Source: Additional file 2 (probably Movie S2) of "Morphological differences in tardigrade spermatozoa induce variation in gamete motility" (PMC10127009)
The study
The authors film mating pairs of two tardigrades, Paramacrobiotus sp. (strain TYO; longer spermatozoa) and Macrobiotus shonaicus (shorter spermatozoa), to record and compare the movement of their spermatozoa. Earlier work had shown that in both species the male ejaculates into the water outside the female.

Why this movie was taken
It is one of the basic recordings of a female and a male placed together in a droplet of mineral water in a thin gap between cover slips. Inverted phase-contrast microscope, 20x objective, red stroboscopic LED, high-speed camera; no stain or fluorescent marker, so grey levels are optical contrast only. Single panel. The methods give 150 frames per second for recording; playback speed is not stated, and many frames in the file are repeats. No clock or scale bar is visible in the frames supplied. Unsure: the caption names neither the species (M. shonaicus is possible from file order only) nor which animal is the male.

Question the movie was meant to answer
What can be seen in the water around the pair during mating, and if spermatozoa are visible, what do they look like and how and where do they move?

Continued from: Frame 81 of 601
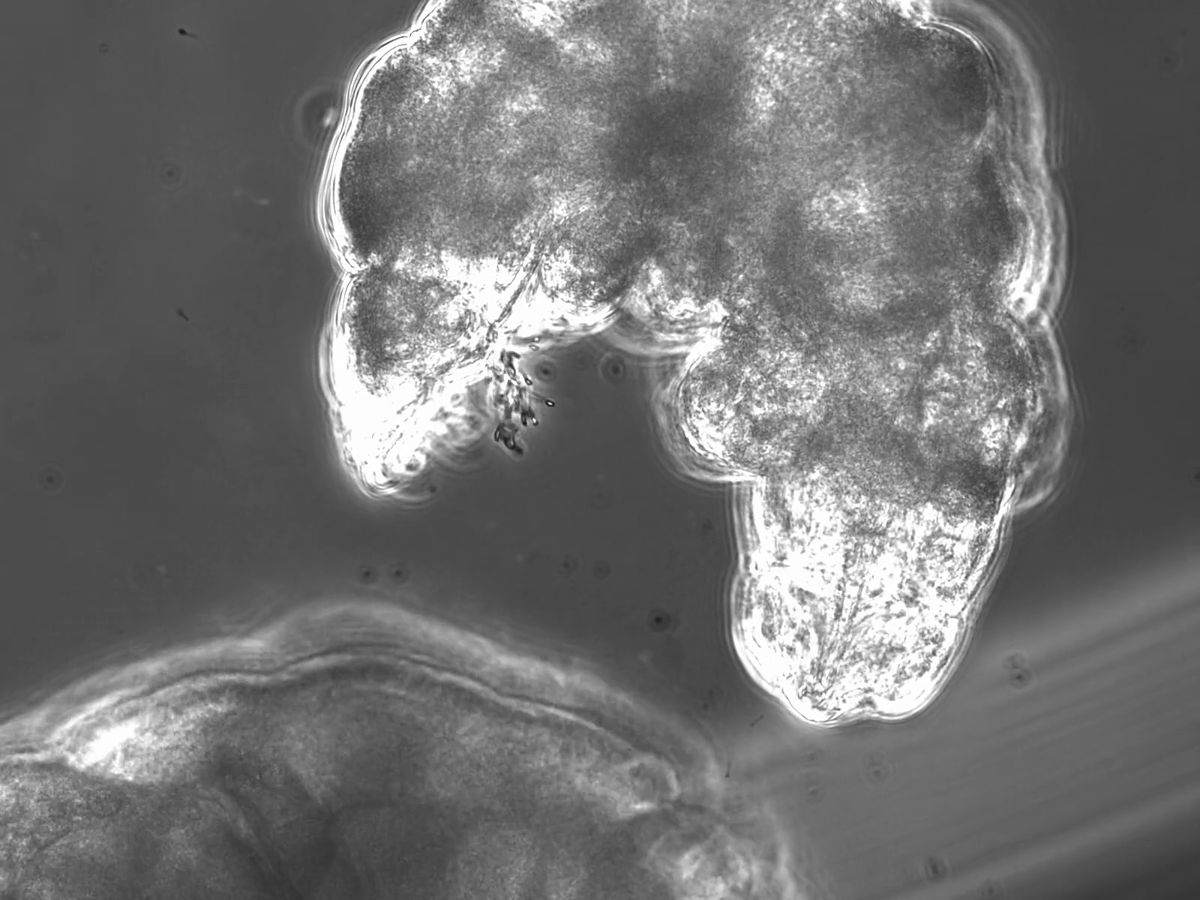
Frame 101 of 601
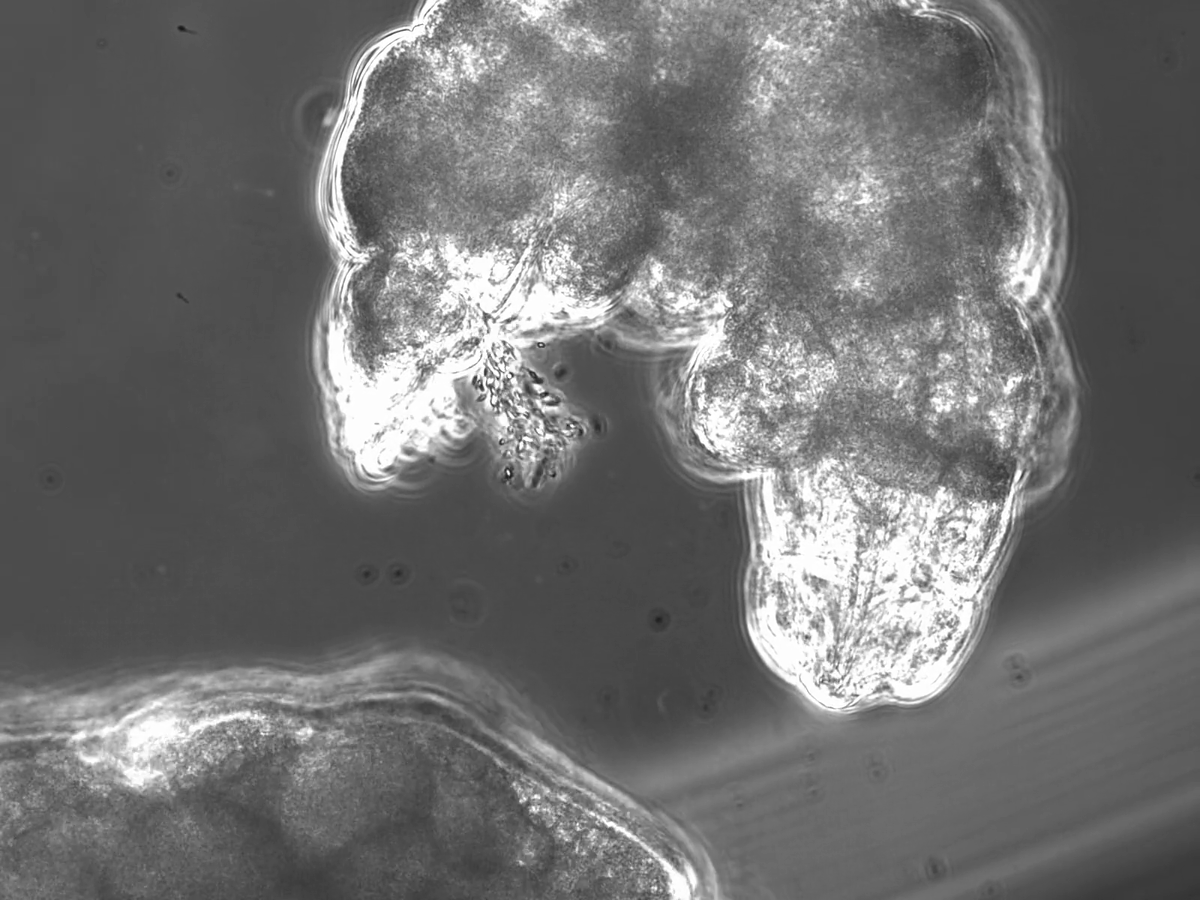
The upper tardigrade keeps discharging, which strengthens the reading of ejaculation and of this animal as the male. The dozen or so bodies have become several dozen, packed in a fan that still narrows to the body edge where the thin internal line ends, so that line is more convincingly a duct reaching the cloaca. Similar size and shape across so many pieces makes faeces less likely; they are probably spermatozoa, each a dark rod with a bright tip, the fine tails mostly hidden in the crowd.

The front advances at first, then nearly stalls while the fan fills and spreads toward the male's head end. A brief squeeze probably drives the early advance, since water drag stops such small cells almost at once when pushing ends. Bodies change orientation within the fan, which could be flagellar beating or crowding by new arrivals; no cell clearly swims free.

The partner withdraws, faster late on, and shows rounded masses inside, possibly oocytes, which would fit a female. The cluster does not follow her.

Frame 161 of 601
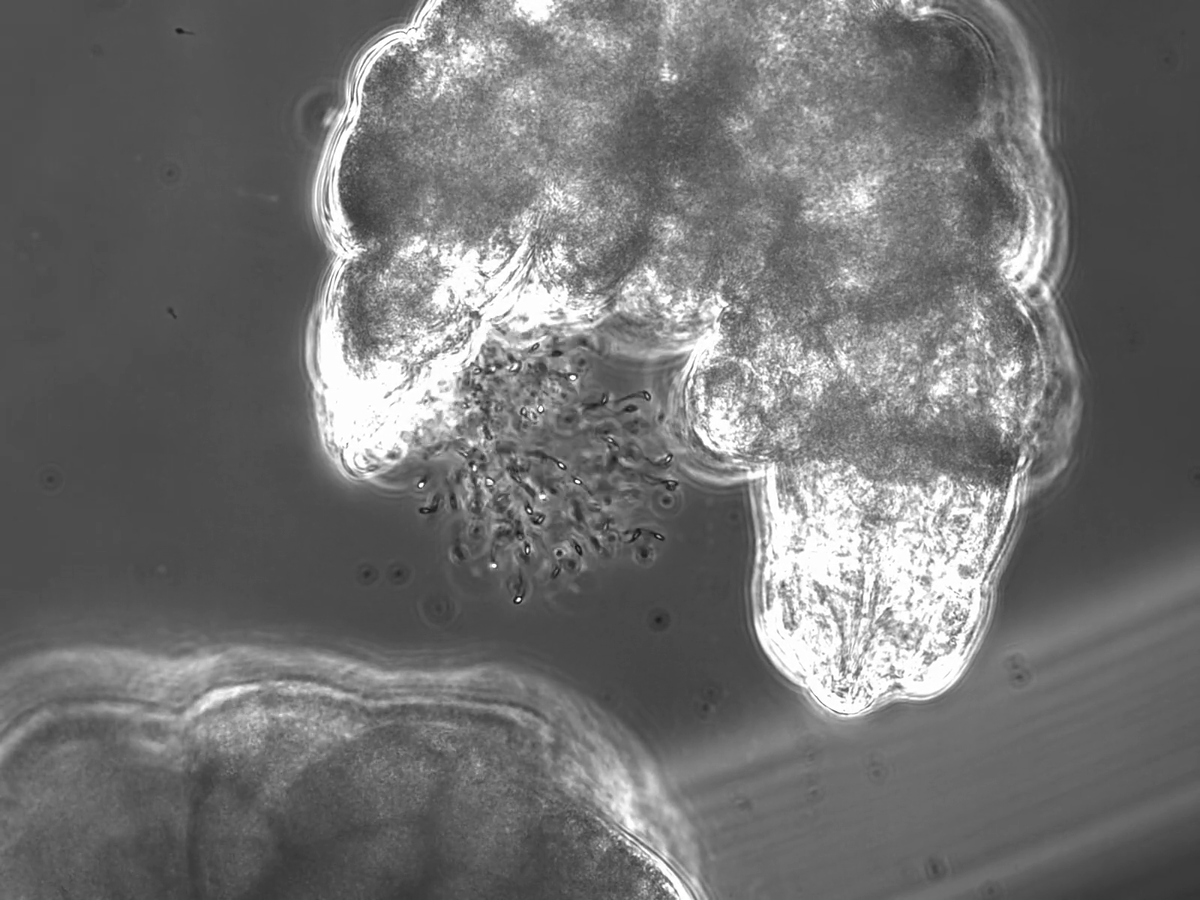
The released cells are dispersing, which makes spermatozoa the most likely identity. The narrow fan opens into a broad, loosely packed cloud, and its front advances fairly steadily instead of stalling as before, from about three to more than five cell lengths from the cloaca. Cells spread sideways as well, along the male's body wall and toward a leg near his head. Since water drag would stop passive cells soon after a squeeze, this continued spreading suggests flagellar swimming, although further discharge pushing from behind could add to it.

As the cells separate, many appear as dark, bent rods with a small bright end, and thin tails now show on several at the rim. Rim cells mostly lie bright end outward. The leading one keeps that end forward while its trailing thread swings from side to side, an early sign of flagellar beating. In related eutardigrades, sperm can fold at a hinge between head and midpiece, so the bright end may be the fold rather than the tip of the head.

The presumed female slows and mainly changes contour, probably by rolling. The cloud crosses only part of the gap and spreads broadly, giving no clear sign of attraction to her.

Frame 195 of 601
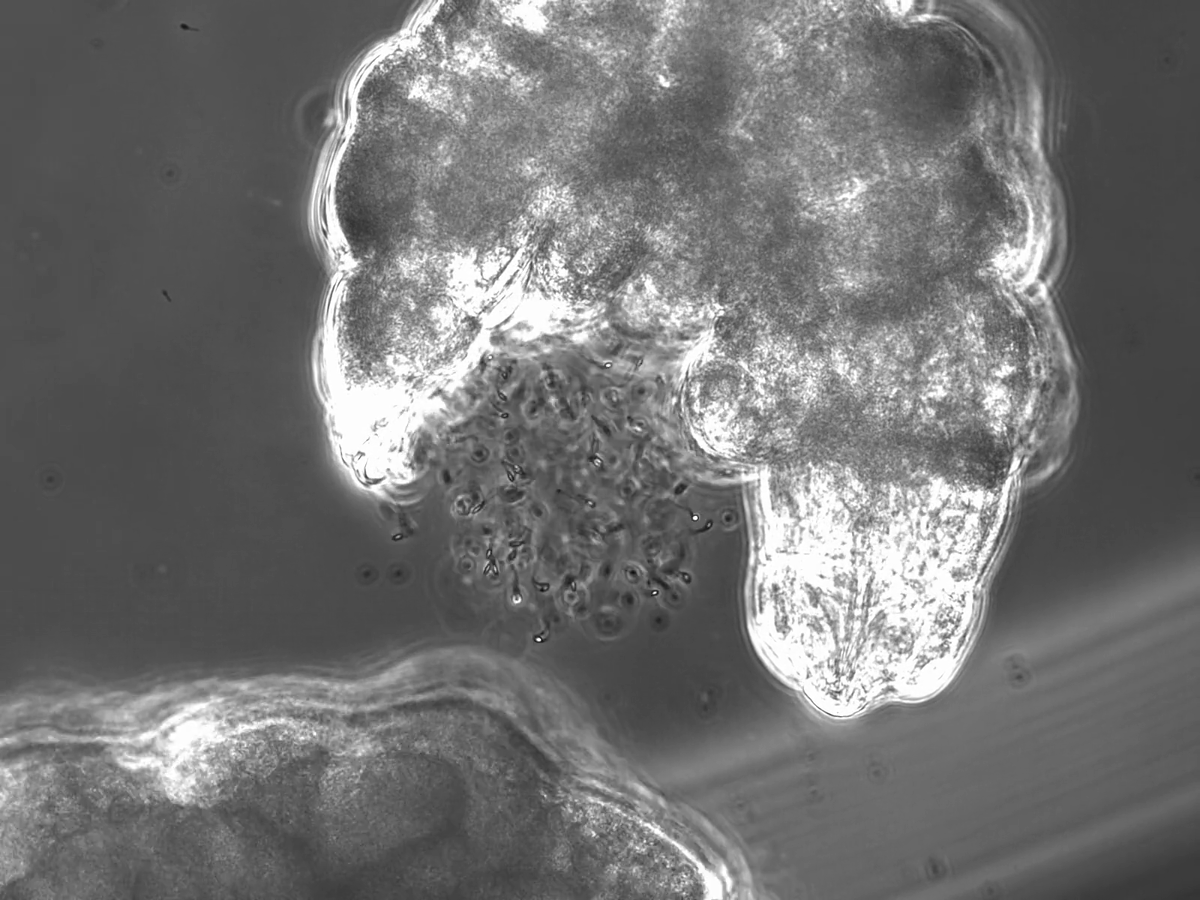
The presumed sperm keep dispersing. The narrow neck at the male's body edge has broadened, so cells now fill the bay between his clawed leg and the leg near his head. The front gains little ground at first, then a few rim cells edge farther out. The foremost cell shows why: it turns on the spot, its tail swinging to one side and then the other, and moves outward again once its bright end points away from the cloud. More cells blur or appear as small rings, probably because they are spreading through the water's depth or turning end-on. A bent pair works slowly around the clawed leg's tip, changing angle as it goes. Such separate paths and turning tails favour flagellar swimming over simple flow.

The presumed female stays almost still, then moves faster late on. Her end slides back beneath the male and a blurred lobe, perhaps a leg or rolled flank, rises toward the cloud while the adjacent flank sinks. Her movement, more than the sperm's advance, narrows the remaining gap; no cell clearly reaches her.

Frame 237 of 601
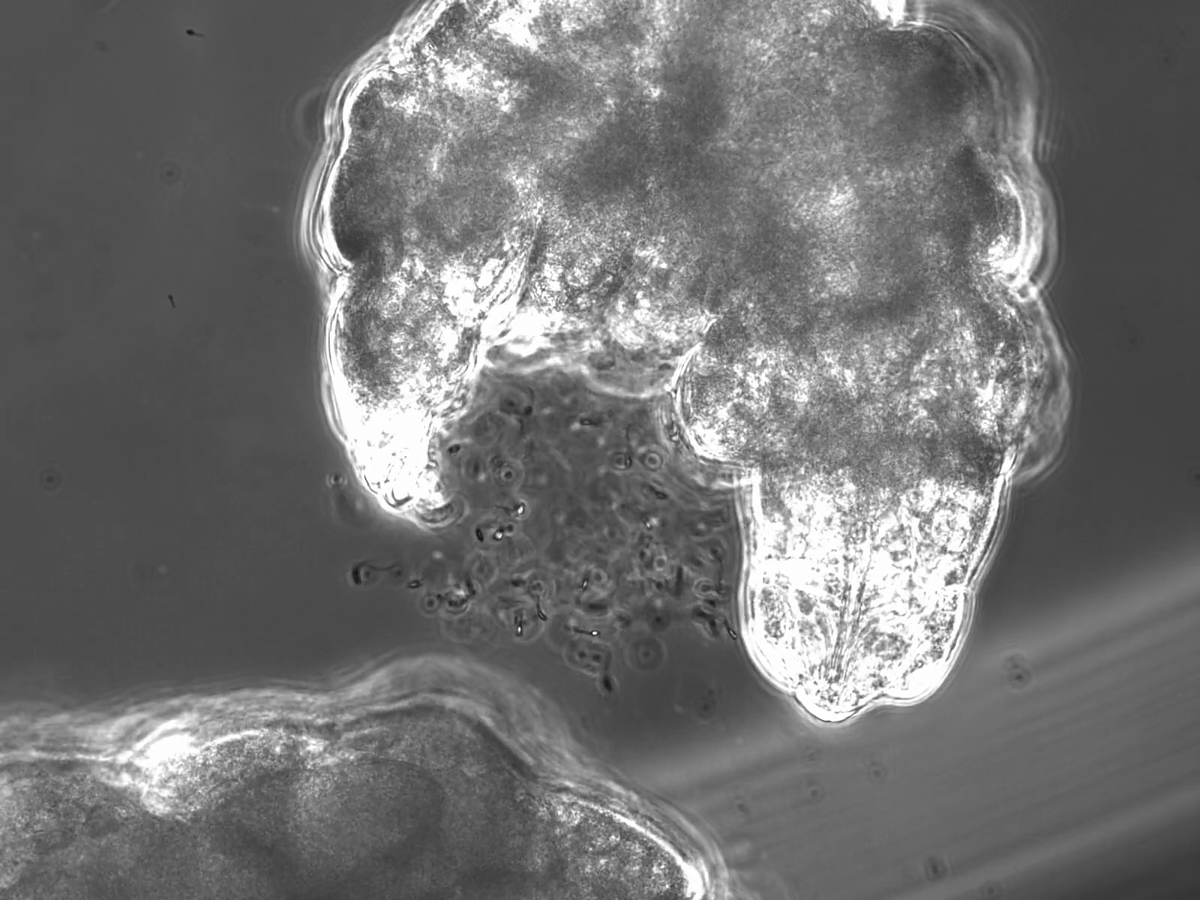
The presumed sperm are now escaping as individuals, and their beating tails can be followed for the first time. Two near the clawed leg leave the cloud side by side, bright ends leading and thin tails behind; each tail passes repeatedly between arched, straight and hooked shapes while the cell advances, then the pair separates and turns outward. Another rounds the claw tip and continues along the leg's outer side. Repeated bending of a trailing tail in a cell that travels and turns is flagellar swimming. The two tailed specks in open water beside the male drift slightly the opposite way, so general drift does not explain the outward paths. The beat rate cannot be read, since playback speed is unknown and the tail changes shape almost completely between neighbouring frames.

The male also pushes fluid about: his body wall bulges into the bay and his clawed leg swings inward, probably through muscle contraction and body-fluid pressure. This could shove the cloud outward and draw water around the leg tip. No new packet emerges at the wall, where cells thin out, so discharge has probably ended.

The presumed female slides back slightly. The cloud's leading cells approach her, but none clearly makes contact, and others spread along the male's head end, showing no preference for her.

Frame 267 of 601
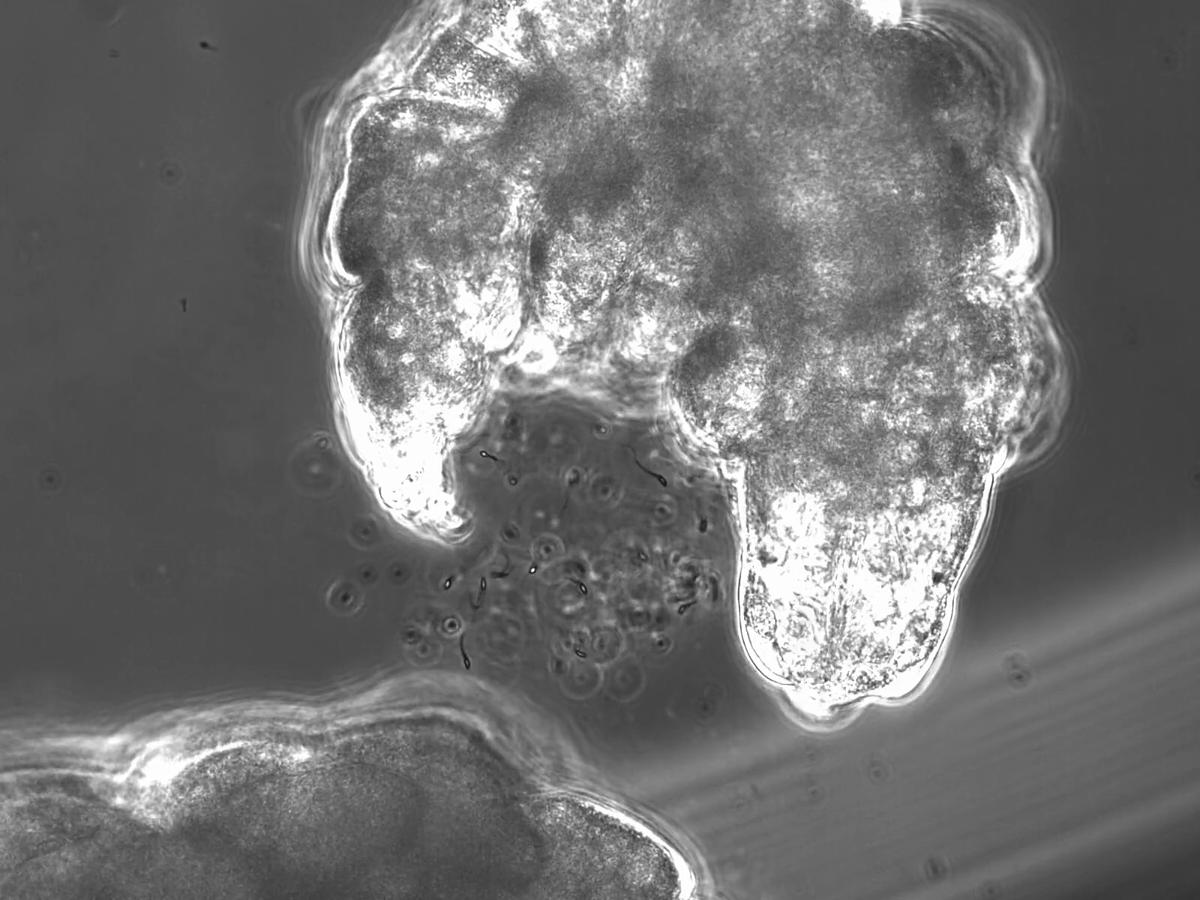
The presumed sperm continue to disperse as swimming single cells, which makes spermatozoa a firm reading. More now show a slender dark part with one thin tail, and in some that turn flat into focus two strands diverge from the bright leading end like a narrow V, as expected if head and tail are folded back from the joint between them. Many others blur into rings, consistent with spread through the water's depth. Near the male's body wall a long-tailed cell travels toward his head end, bright end first, about half its own length, while its tail passes from hooked to straight to S-shaped: flagellar bending, not rigid drift.

Cells beyond the claw spread outward as the tailed specks in open water drift slightly the other way, though local flow from the male could add to their movement. He is still flexing: his clawed leg and head end draw slightly inward around the cloud, and his body wall bulges farther into the bay, without another visible discharge.

The presumed female shifts little. One cell with its bright end toward her and tail trailing nears her edge, without clear contact; others lie in various orientations or cluster beside the male's head, so attraction to her remains unsupported.

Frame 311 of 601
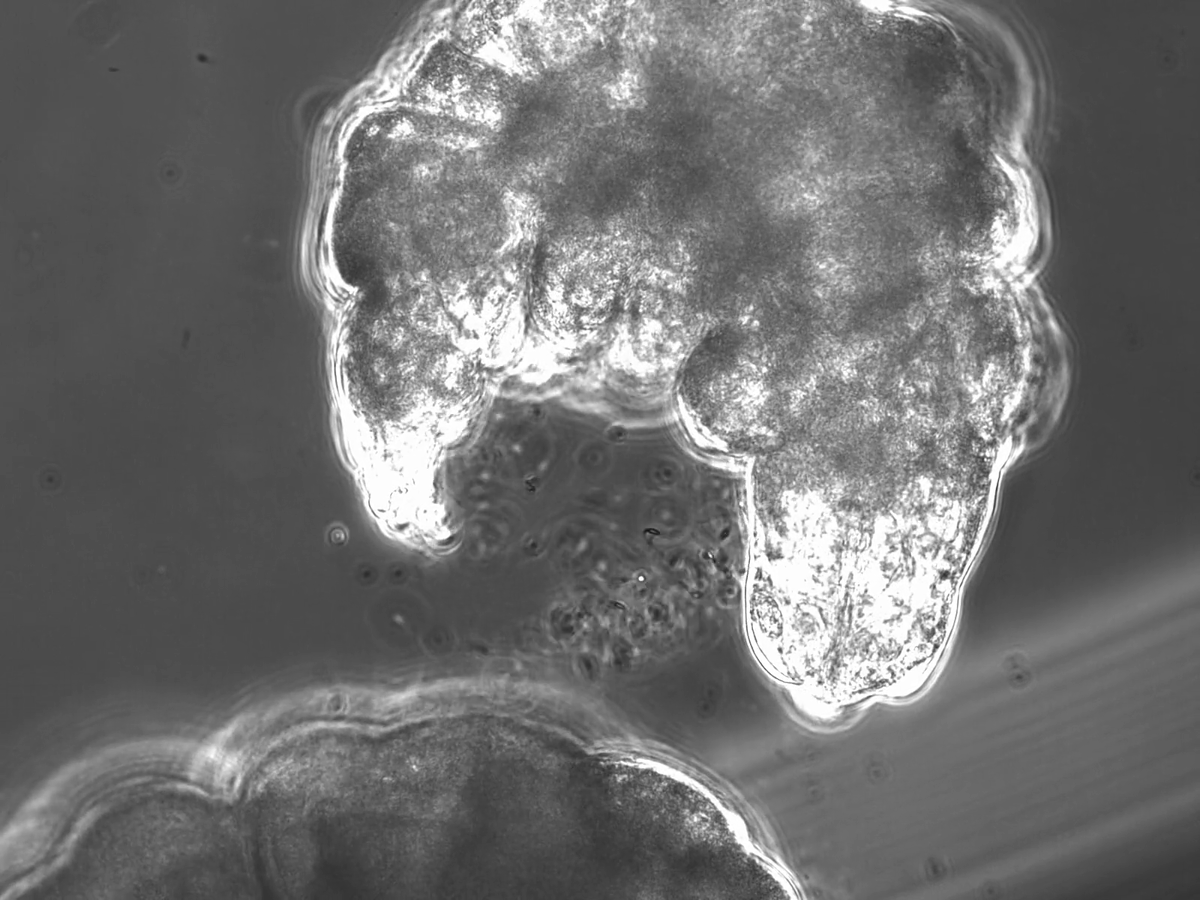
The presumed sperm stop spreading as one broad cloud: most now gather beside the male's head, while the bay near his clawed leg and body wall thins out. The presumed female slides the same way beneath them, her body folds travelling with her, so the water she drags is a likely cause. Flagellar swimming along the male's body surface could also gather them, and attraction need not be involved.

One cell clearly opposes this shift. It advances bright end first toward the clawed leg while the tail behind it lashes through straight, wavy and kinked shapes; at moments two strands fork from the bright end, so the cell is probably folded with its head–tail joint leading. It then disappears at the leg's edge. Movement against the general shift, with an active tail, is strong evidence of self-propulsion.

The cell nearest the female, and others close by, cross her blurred margin and vanish; they may have passed over or under her, so contact is unproven. The male relaxes his curl, his clawed leg and head end parting slightly. Two dots outside his claw never move, so they are not swimming sperm.

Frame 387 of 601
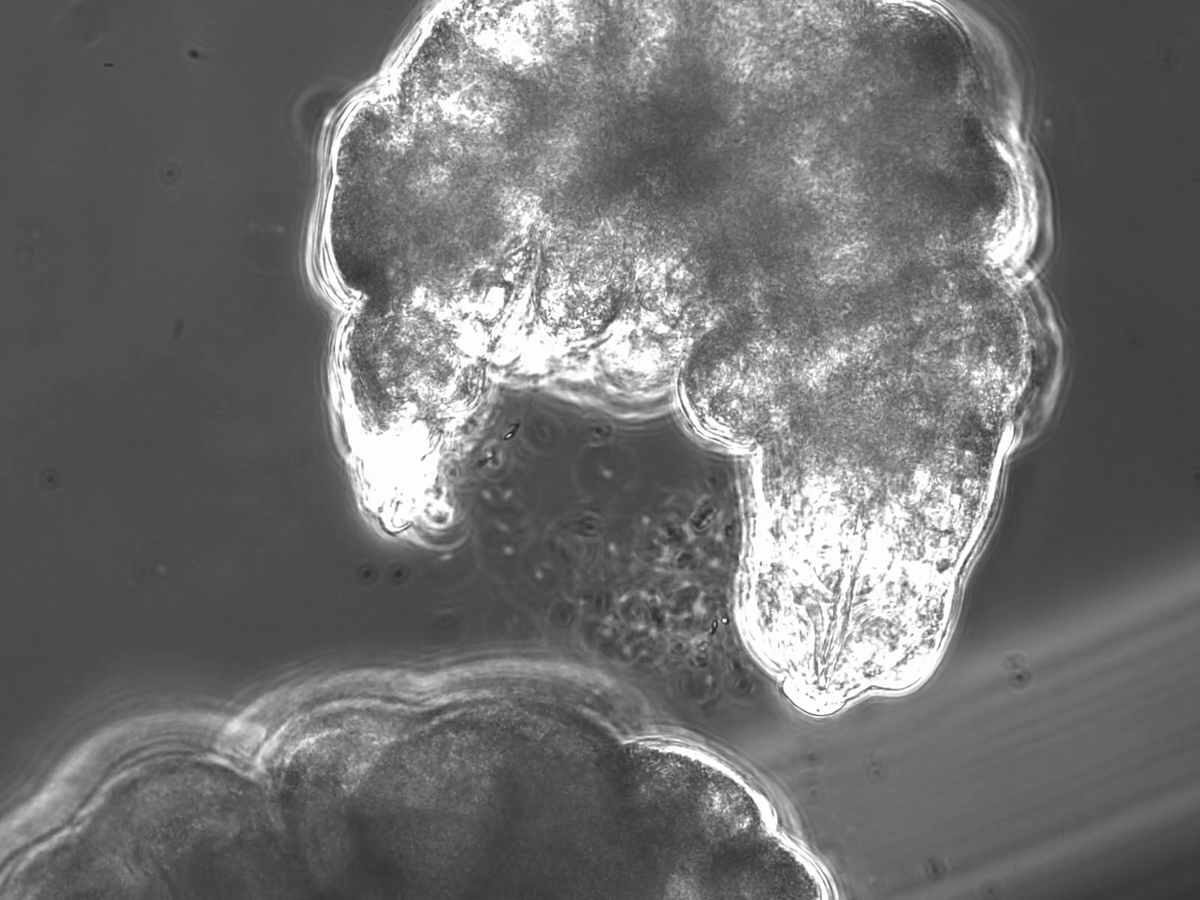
The presumed sperm now persist as a loose group beside the male's head, instead of dispersing farther. The group lengthens along his flank toward the narrowing space between the partners. Two single cells swim by beating their tails. One leaves the body wall bright end first, covers about its own length toward the group while its tail alternates between straight and hooked, and then blurs. Another, outside the clawed leg, turns its bright end toward the leg's flank and disappears at the edge, its tail still lashing in view after the front has gone. Their different headings and active tails rule out one uniform current as the whole explanation. Bull sperm in narrow channels gather along walls and in corners [PMC4876399], so surface-following could explain the gathering here without chemical attraction.

The presumed female keeps sliding beneath the male's head, her rounded inner masses clearer, as oocytes might appear. The nearest cells approach her margin, but contact is unproven. The male's clawed leg shortens and turns late on, probably through retractor contraction. Paired lines converging on the tip of his tapered end may be the feeding apparatus, supporting its identity as the head. No packet bursts out, but blurred cells begin to collect where the leg's inner flank meets the body wall.

